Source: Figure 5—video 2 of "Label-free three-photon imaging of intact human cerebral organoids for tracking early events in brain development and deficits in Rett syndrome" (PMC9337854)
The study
The authors grow cerebral organoids from induced pluripotent stem cells of Rett syndrome patients, with either mutant MECP2 (RTT-MT) or normal MECP2 (RTT-WT, isogenic control). They image them whole and uncleared with a custom microscope using third harmonic generation (THG), an intrinsic signal needing no dye.

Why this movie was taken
It is the mutant (RTT-MT) half of a pair; the other movie shows an RTT-WT organoid. The organoid is alive, about 5 weeks old, in a microincubator at 37 °C. Red is presumably the THG signal, bright in the cell bodies of neurons; the larger red balls may be software-drawn spots on tracked cells (not stated). Coloured lines are whole tracks, already drawn in the first frame; line colour gives instantaneous speed (bar 1.313 to 10.777, µm/hr by the caption). The ventricular cavity is at the top, the cortical plate side at the bottom. Axes are Y and Z in µm; scale bar 30 µm. The movie covers 12 hr; volumes were generally taken every 20 min. The printed clock is hidden by the colour bar.

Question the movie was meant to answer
How do individual cells move through the ventricular zone of a mutant organoid, in path and speed?

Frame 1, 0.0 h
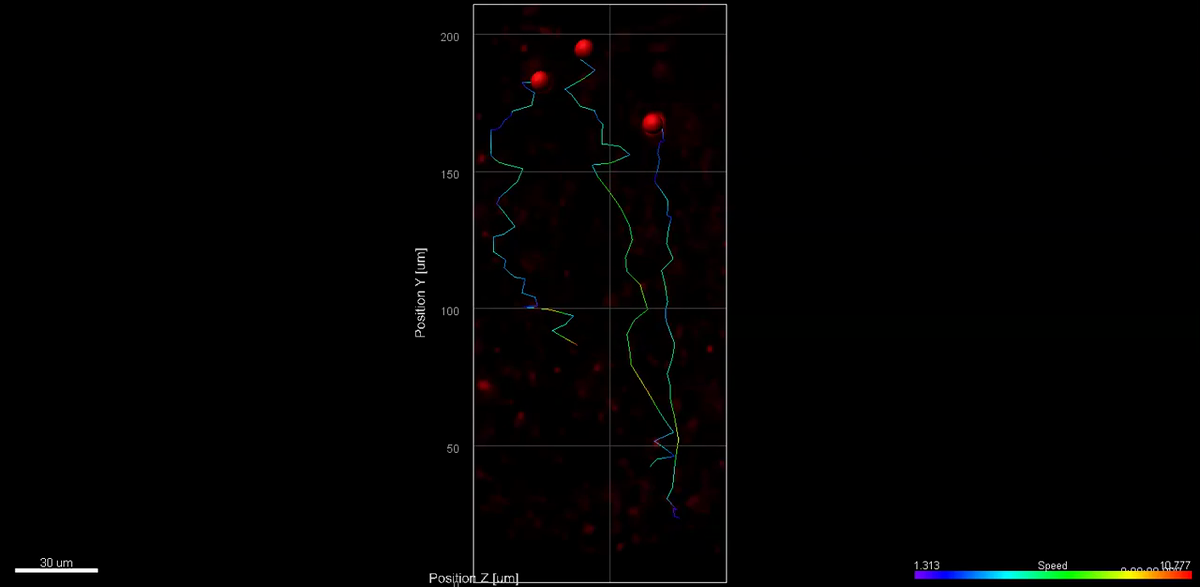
The ventricular zone here is the germinal layer of a living cerebral organoid. Radial glial progenitors normally divide beside the cavity and span the wall with radial fibres. Newborn neurons climb these toward the cortical plate in saltatory steps: a leading process extends, then microtubules and actomyosin pull the nucleus after it. These cells carry mutant MECP2, a methyl-DNA-binding regulator of gene expression, and the experiment asks whether its loss of function alters that journey.

At the start, three tracked cells sit near the ventricular cavity, with most of their journey ahead. They are probably young migrating neurons, though THG, which arises from intrinsic optical differences rather than a lineage marker, cannot establish this. Faint, scattered signal shows surrounding bodies but no visible fibre scaffold.

The pre-drawn tracks reveal what follows: all three cells travel toward the cortical plate, one fairly straight, one with detours, and one winding and finishing farthest from the plate. Their colours vary along each path, so speed is uneven. Absolute speeds need caution, because the longest track's net distance, about 155 µm in 12 hr, would exceed the scale's maximum. Three cells alone, without the control, cannot show a mutant defect.

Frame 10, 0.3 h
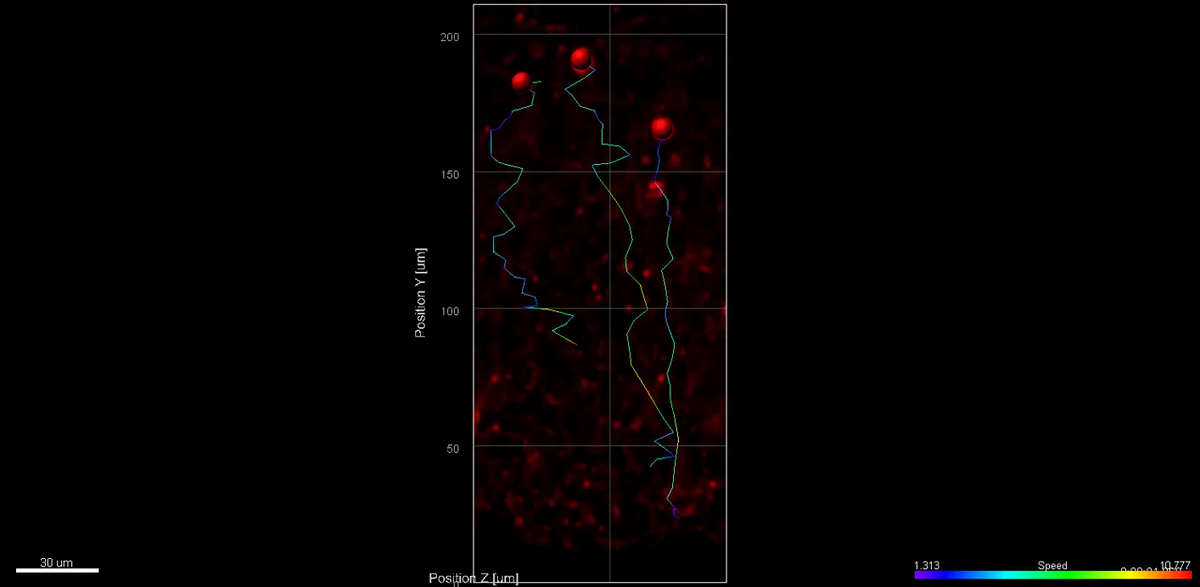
The three cells have begun to move, but only one mainly toward the cortical plate. The cell in the middle advances about 3–4 µm plateward, the straighter traveller moves a similar distance mostly sideways, and the future winding cell shifts about 7 µm sideways with almost no advance. Lateral steps like these could mean a cell that has not yet settled on a radial fibre, a multipolar-like search, or passive jostling by neighbouring nuclei in the crowded epithelium; without visible processes, one step cannot separate them.

If this is one 20 min interval, 7 µm equals about 20 µm/hr, again above the scale's maximum. The scale probably reads closer to µm per imaging step.

More surrounding bodies now show THG, but they brighten together across the wall, so this is more likely imaging than a cellular response. The bright untracked body ahead of the straighter traveller need not be newly arrived.

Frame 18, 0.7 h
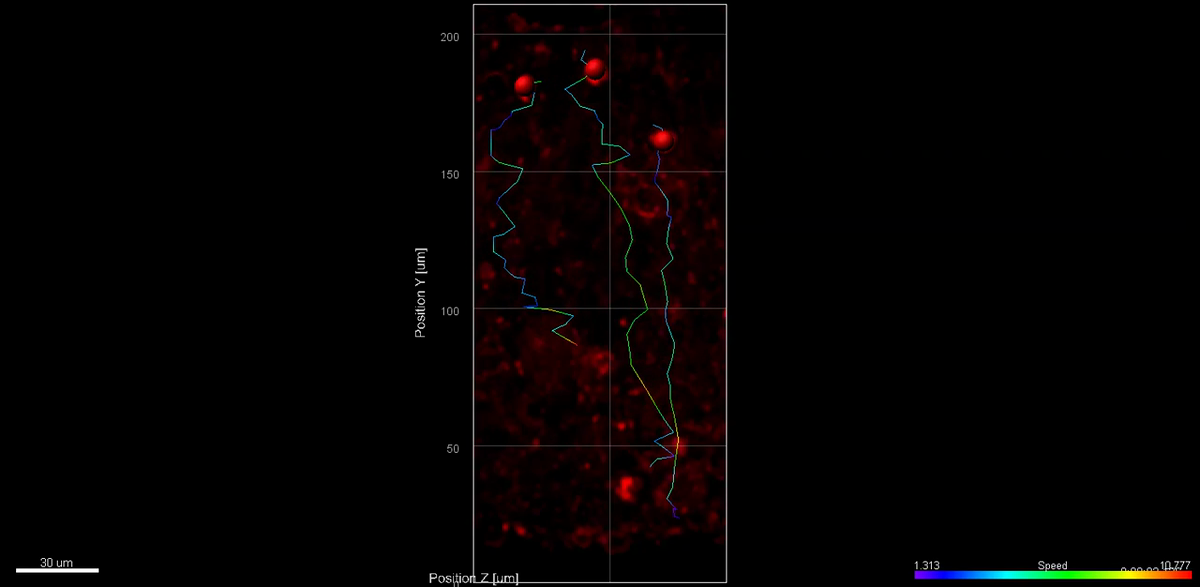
The migrating cells now diverge in pace, and all three gain ground toward the cortical plate. The middle cell travels farthest, about 6 µm, angled sideways as much as plateward. The straighter traveller turns from its earlier lateral step and advances about 4–5 µm almost directly plateward, while the winding cell slows to about 2 µm. That mix fits saltatory migration, in which nuclear pulls alternate with pauses, and the straighter cell may now be following a radial fibre. Yet no leading process or fibre is visible, so crowding by neighbours remains possible. The positions change in one imaging step, so motion within it is unresolved.

The middle cell's step, about 18 µm/hr over 20 min, again supports reading the scale as µm per step.

Untracked bodies change too abruptly to follow: the one ahead of the straighter traveller is lost, a ring-like signal appears nearby, and a bright lobed body appears near the plate. Its lobes alone do not establish division, and changes in sampling or focus could explain these differences.

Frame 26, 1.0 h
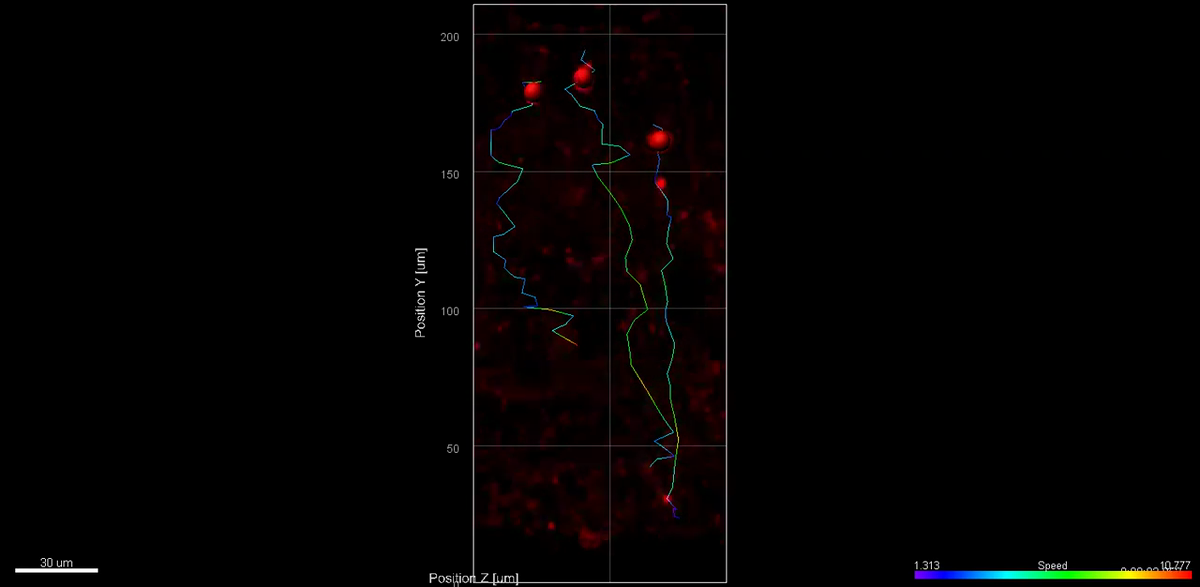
The migrating cells keep alternating steps and pauses, and now both the middle and winding cells move back sideways. The straighter traveller nearly stops, moving about 1 µm after its plateward advance, while the middle cell covers about 5 µm and the winding cell about 4 µm. A pause after an advance fits saltatory migration, perhaps with the nucleus waiting for the next pull, but it gives no further support to my suggestion that this cell follows a fibre.

The other two cells converge, the middle cell reversing its last sideways step and the winding cell continuing back from its first one, while gaining 2–3 µm toward the plate. Opposite directions rule out uniform tissue drift as the whole cause. Exploratory movement or jostling by neighbours remains possible, as does position error, because sideways here is Z, probably the less precise depth axis.

The ring and lobed body are gone and a compact body appears ahead of the straighter traveller. Their rapid turnover, with dimmer signal across the wall, favours sampling over cell arrival or loss.

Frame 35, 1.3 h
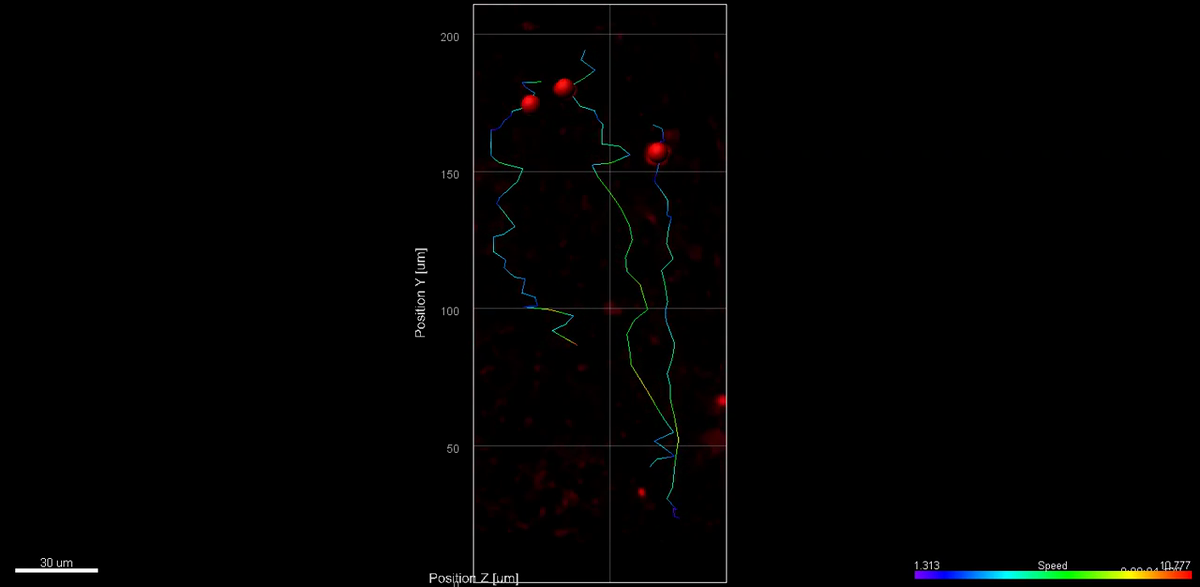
All three tracked cells now advance toward the cortical plate together, each gaining about 4–5 µm. The straighter traveller resumes after its near-stop, moving almost directly plateward. Pause then advance is what saltatory nuclear movement would produce, with the motors pulling the nucleus forward again after a rest. The winding cell also heads mainly plateward, while the middle cell slips a further 7 µm sideways, bringing it to about 14 µm from the winding cell.

Such similar plateward gains could also include a shared tissue shift, and the dim, changing background offers no reliable landmark to test this. Drift alone cannot explain the middle cell's extra sideways step, although depth error could contribute. Interkinetic nuclear migration is another possibility I should have raised: radial glial nuclei also move away from the cavity after division. Position alone cannot distinguish these progenitors from young neurons.

The compact body ahead of the straighter traveller is no longer visible, while other bodies appear nearer the plate, again too abruptly to link as moving cells.

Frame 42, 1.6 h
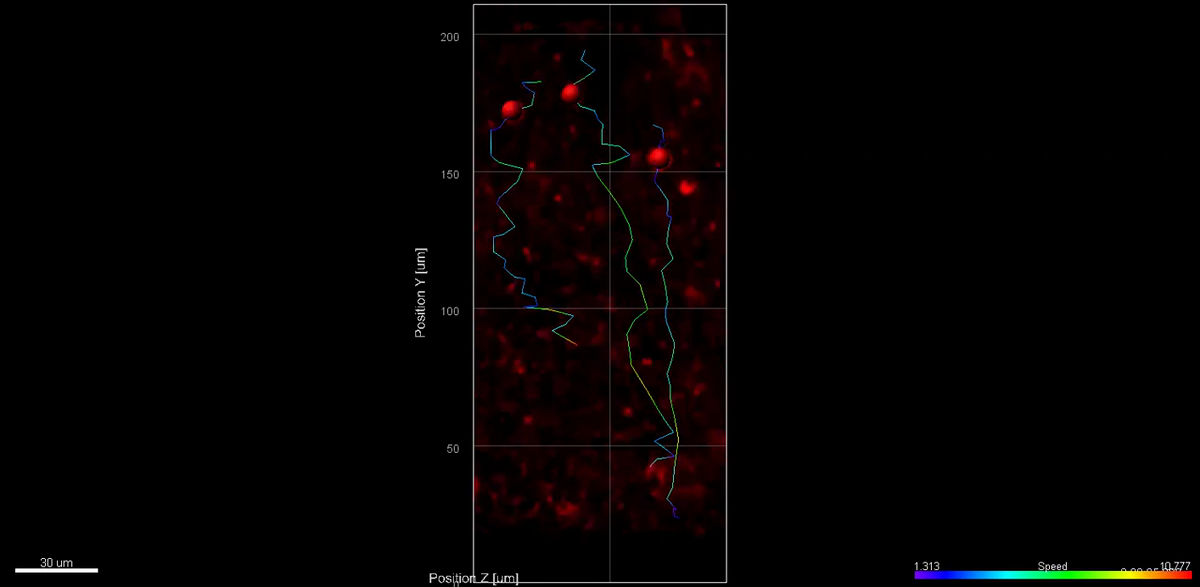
The three tracked cells each gain only about 2 µm toward the cortical plate, roughly half their previous advance. Two matched gains in a row, with all three slowing together, strengthen the case for a shared component such as slow tissue shift, growth or specimen drift. If so, the straighter traveller, which moves almost purely plateward, may be nearly paused, and its last advance is weaker evidence for a nuclear pull than I suggested.

Cell-specific movement still shows sideways. The winding cell steps about 6–7 µm one way and the middle cell 2–3 µm the other, undoing their convergence and widening their separation from about 14 to 22 µm. Such reversals fit a wandering search or shoving by neighbours better than steady travel along one fibre, though depth error remains possible.

THG brightens across the whole wall, probably through imaging. It reveals densely scattered small structures but no fibres, and a compact body about 15 µm from the straighter traveller cannot be called a new arrival.

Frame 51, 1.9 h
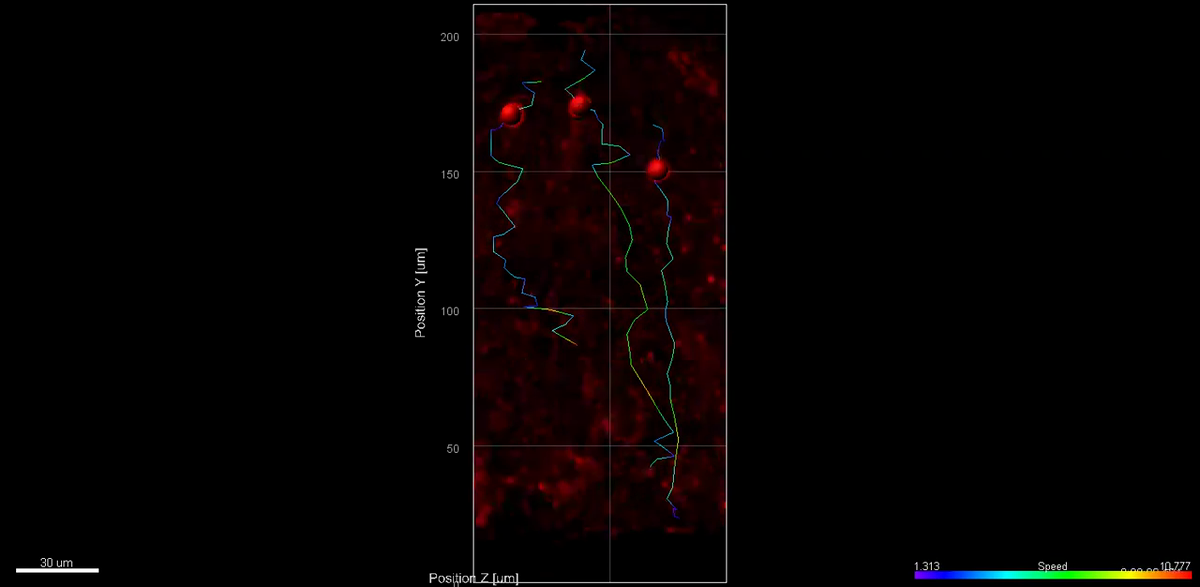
The tracked cells fall out of step again, which suggests that each is moving partly on its own. The straighter traveller gains about 4 µm almost directly toward the cortical plate, and the middle cell gains a similar amount while stepping about 3 µm sideways. The winding cell advances only about 1 µm, with no clear sideways shift. A uniform tissue shift could account for only part of this, so the shared component I favoured last time cannot be the whole explanation.

The straighter cell's advance after a small gain again fits pause-and-pull nuclear movement, perhaps along a radial fibre, though interkinetic movement of a progenitor nucleus remains possible. The middle cell continues sideways in the same direction as its last step, widening its gap from the winding cell to about 25 µm. This sideways run looks less like random jitter, but two depth steps are thin evidence.

The compact body near the straighter traveller disappears as THG across the wall becomes more diffuse, so sampling or focus is likelier than cell loss.

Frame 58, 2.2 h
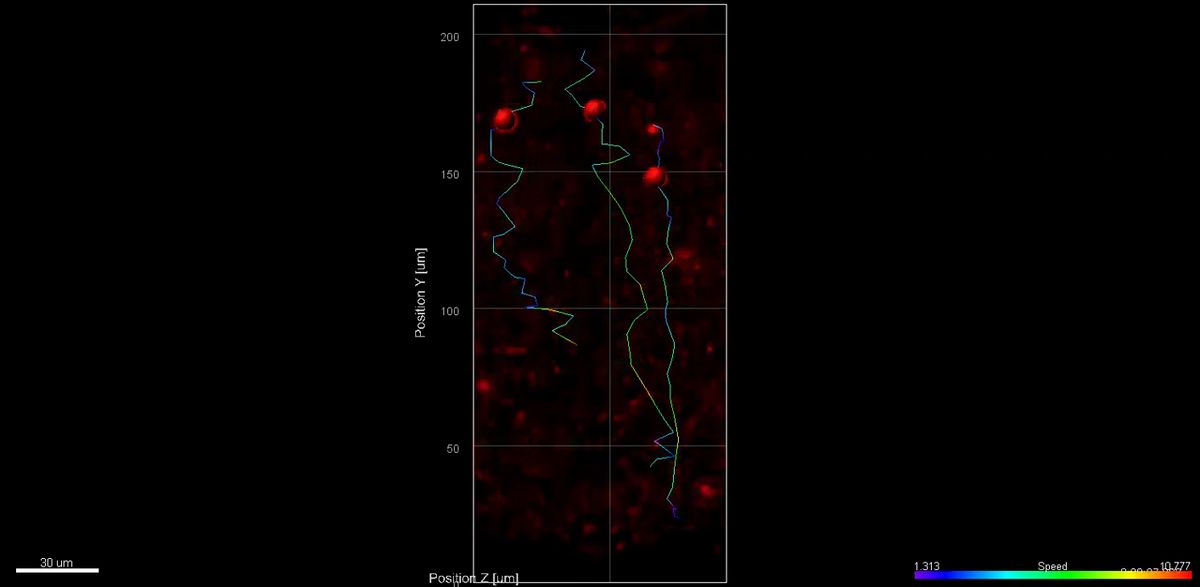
The three tracked cells spread apart sideways while each gains only about 2 µm toward the cortical plate. The middle cell moves most, 5–6 µm sideways in the same direction as its last two steps. The winding cell shifts 2–3 µm the opposite way, widening their gap to about 33 µm. Three consecutive steps one way make the middle cell's sideways run less likely to be depth error alone; it is probably directed lateral movement or steady pushing by neighbours.

The straighter traveller slows to 2–3 µm after its larger advance, which fits a pause between nuclear pulls. But the matched plateward gains again allow a small shared tissue shift.

A compact THG body now sits about 16 µm behind this cell, almost where its track began. It is probably the traveller's own starting image rather than a follower or a daughter, because the surrounding bodies have also returned to the arrangement of the first time point. Tissue imaged seven steps later would not be expected to return to that arrangement, after differing at every step between, so the surroundings shown here are probably a redisplayed volume.

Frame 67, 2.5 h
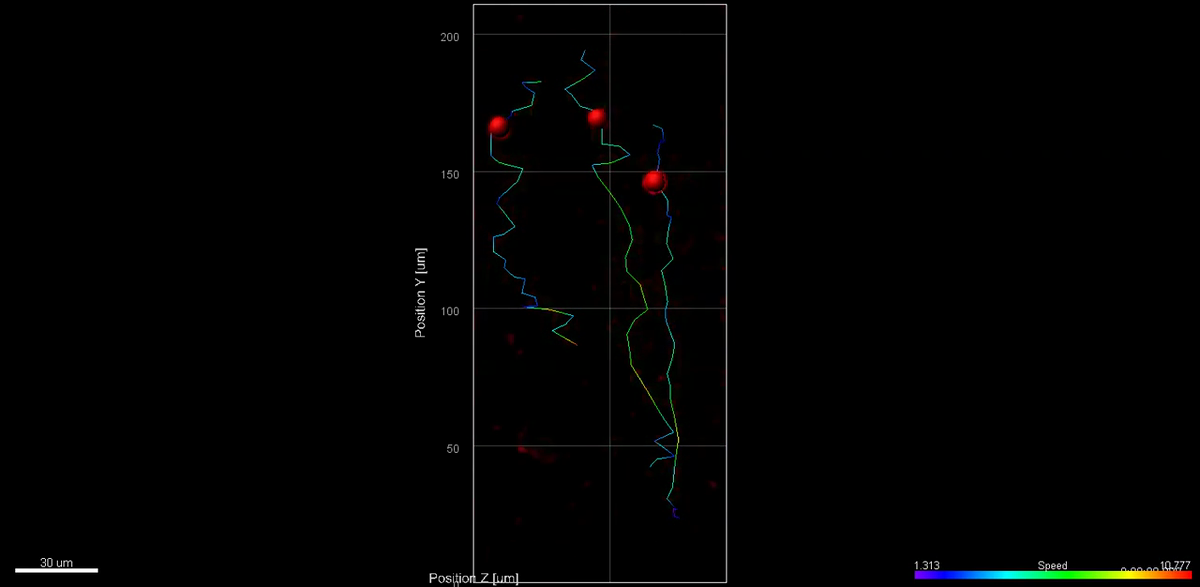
The tracked cells keep creeping toward the cortical plate at a similar, modest pace, but the middle cell's sideways run stops. It now advances about 3 µm almost directly plateward, while the straighter traveller gains about 2 µm with no sideways shift. The middle cell may have settled onto a radial route, or neighbours may have stopped pushing it; one step cannot tell. The winding cell gains about 2 µm plateward and slips 2–3 µm farther from the middle cell, which fits continued lateral wandering. The similar plateward gains again allow a shared tissue shift, so they are weak evidence for active nuclear pulls.

THG nearly vanishes across the whole wall, including the body behind the straighter traveller, so an imaging change is far likelier than simultaneous cell loss. The three markers stay bright, which strongly suggests they are drawn spots: they report tracked position, not the cells' own THG or size.

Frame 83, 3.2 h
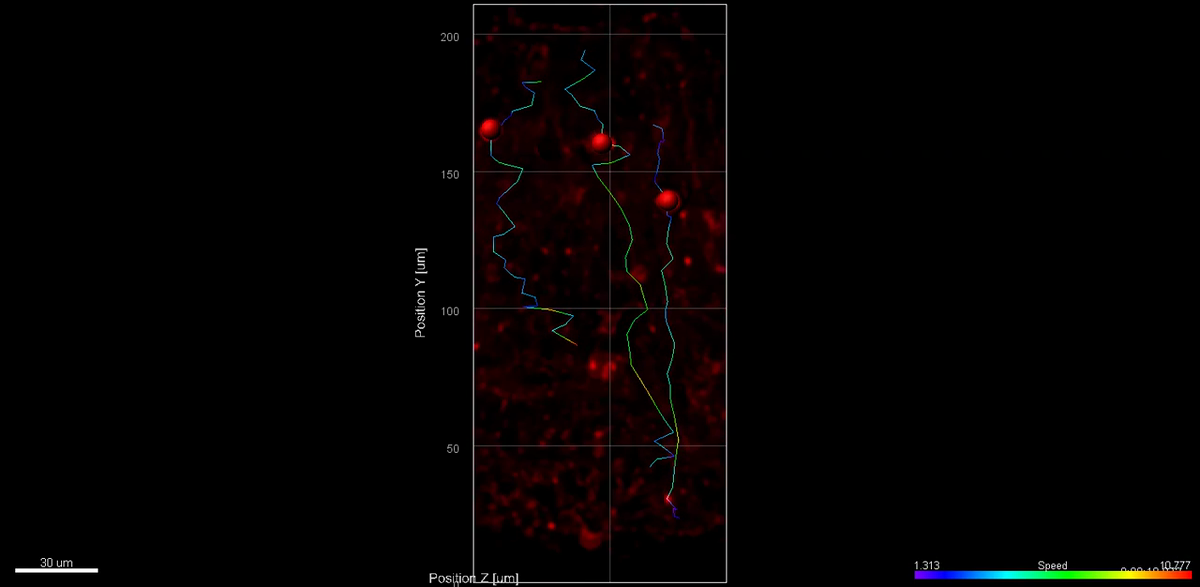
The three tracked cells now differ sharply in plateward progress. The middle cell gains about 9 µm, roughly 2 µm in one imaging step and then 7 µm in the next, with little sideways movement. A slow step followed by a lunge fits saltatory nuclear movement and strengthens the suggestion that this cell has settled onto a radial route. The winding cell gains only about 1 µm while slipping about 3 µm sideways, so shared tissue drift cannot explain the middle cell's lunge.

The straighter traveller gains about 3.5 µm in each step but also drifts about 5 µm sideways in total. That steady diagonal suggests continuous creeping or pushing by neighbours more than a pull along one straight fibre.

THG returns across the wall, confirming that its near-loss was imaging. But the bodies come back in the arrangement seen at 0.7 h and then at 1.0 h, including a cluster midway to the plate, so they look like redisplayed volumes and say little about the tissue now. Faint elongated streaks near the cavity could be radial processes, but none visibly joins a tracked cell.

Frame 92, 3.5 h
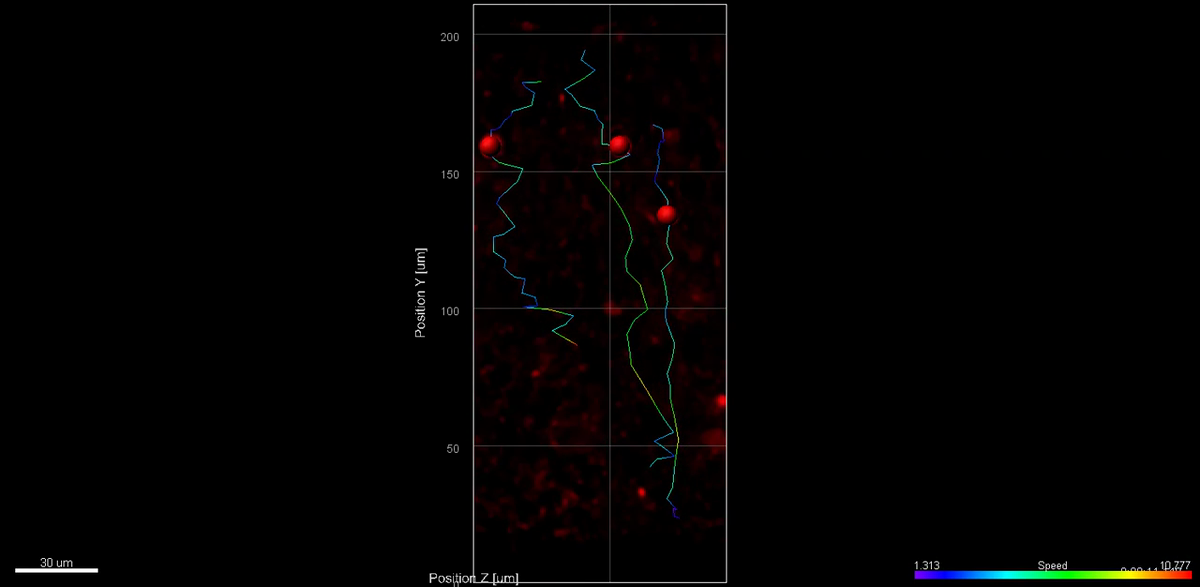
The middle cell breaks off its plateward run and moves about 7 µm sideways, gaining only about 1 µm toward the cortical plate. This weakens my suggestion that it had settled on a radial route. It may be exploring laterally between guides, or neighbours may be displacing it, and its pre-drawn track shows the detour will soon reverse.

The winding cell does the opposite, advancing about 6 µm almost straight plateward after nearly stalling. The straighter traveller gains about 5 µm with almost no sideways shift, so its earlier diagonal creep was temporary. Pause followed by advance fits a nuclear pull in the winding cell, but these two similar gains could include tissue shift. The middle cell's small gain argues against uniform drift as the whole cause.

THG dims across the wall and the midway cluster and the streaks near the cavity are replaced by the arrangement of bodies seen at 1.3 h, so the surroundings again look redisplayed. The streaks therefore remain weak evidence for radial processes.

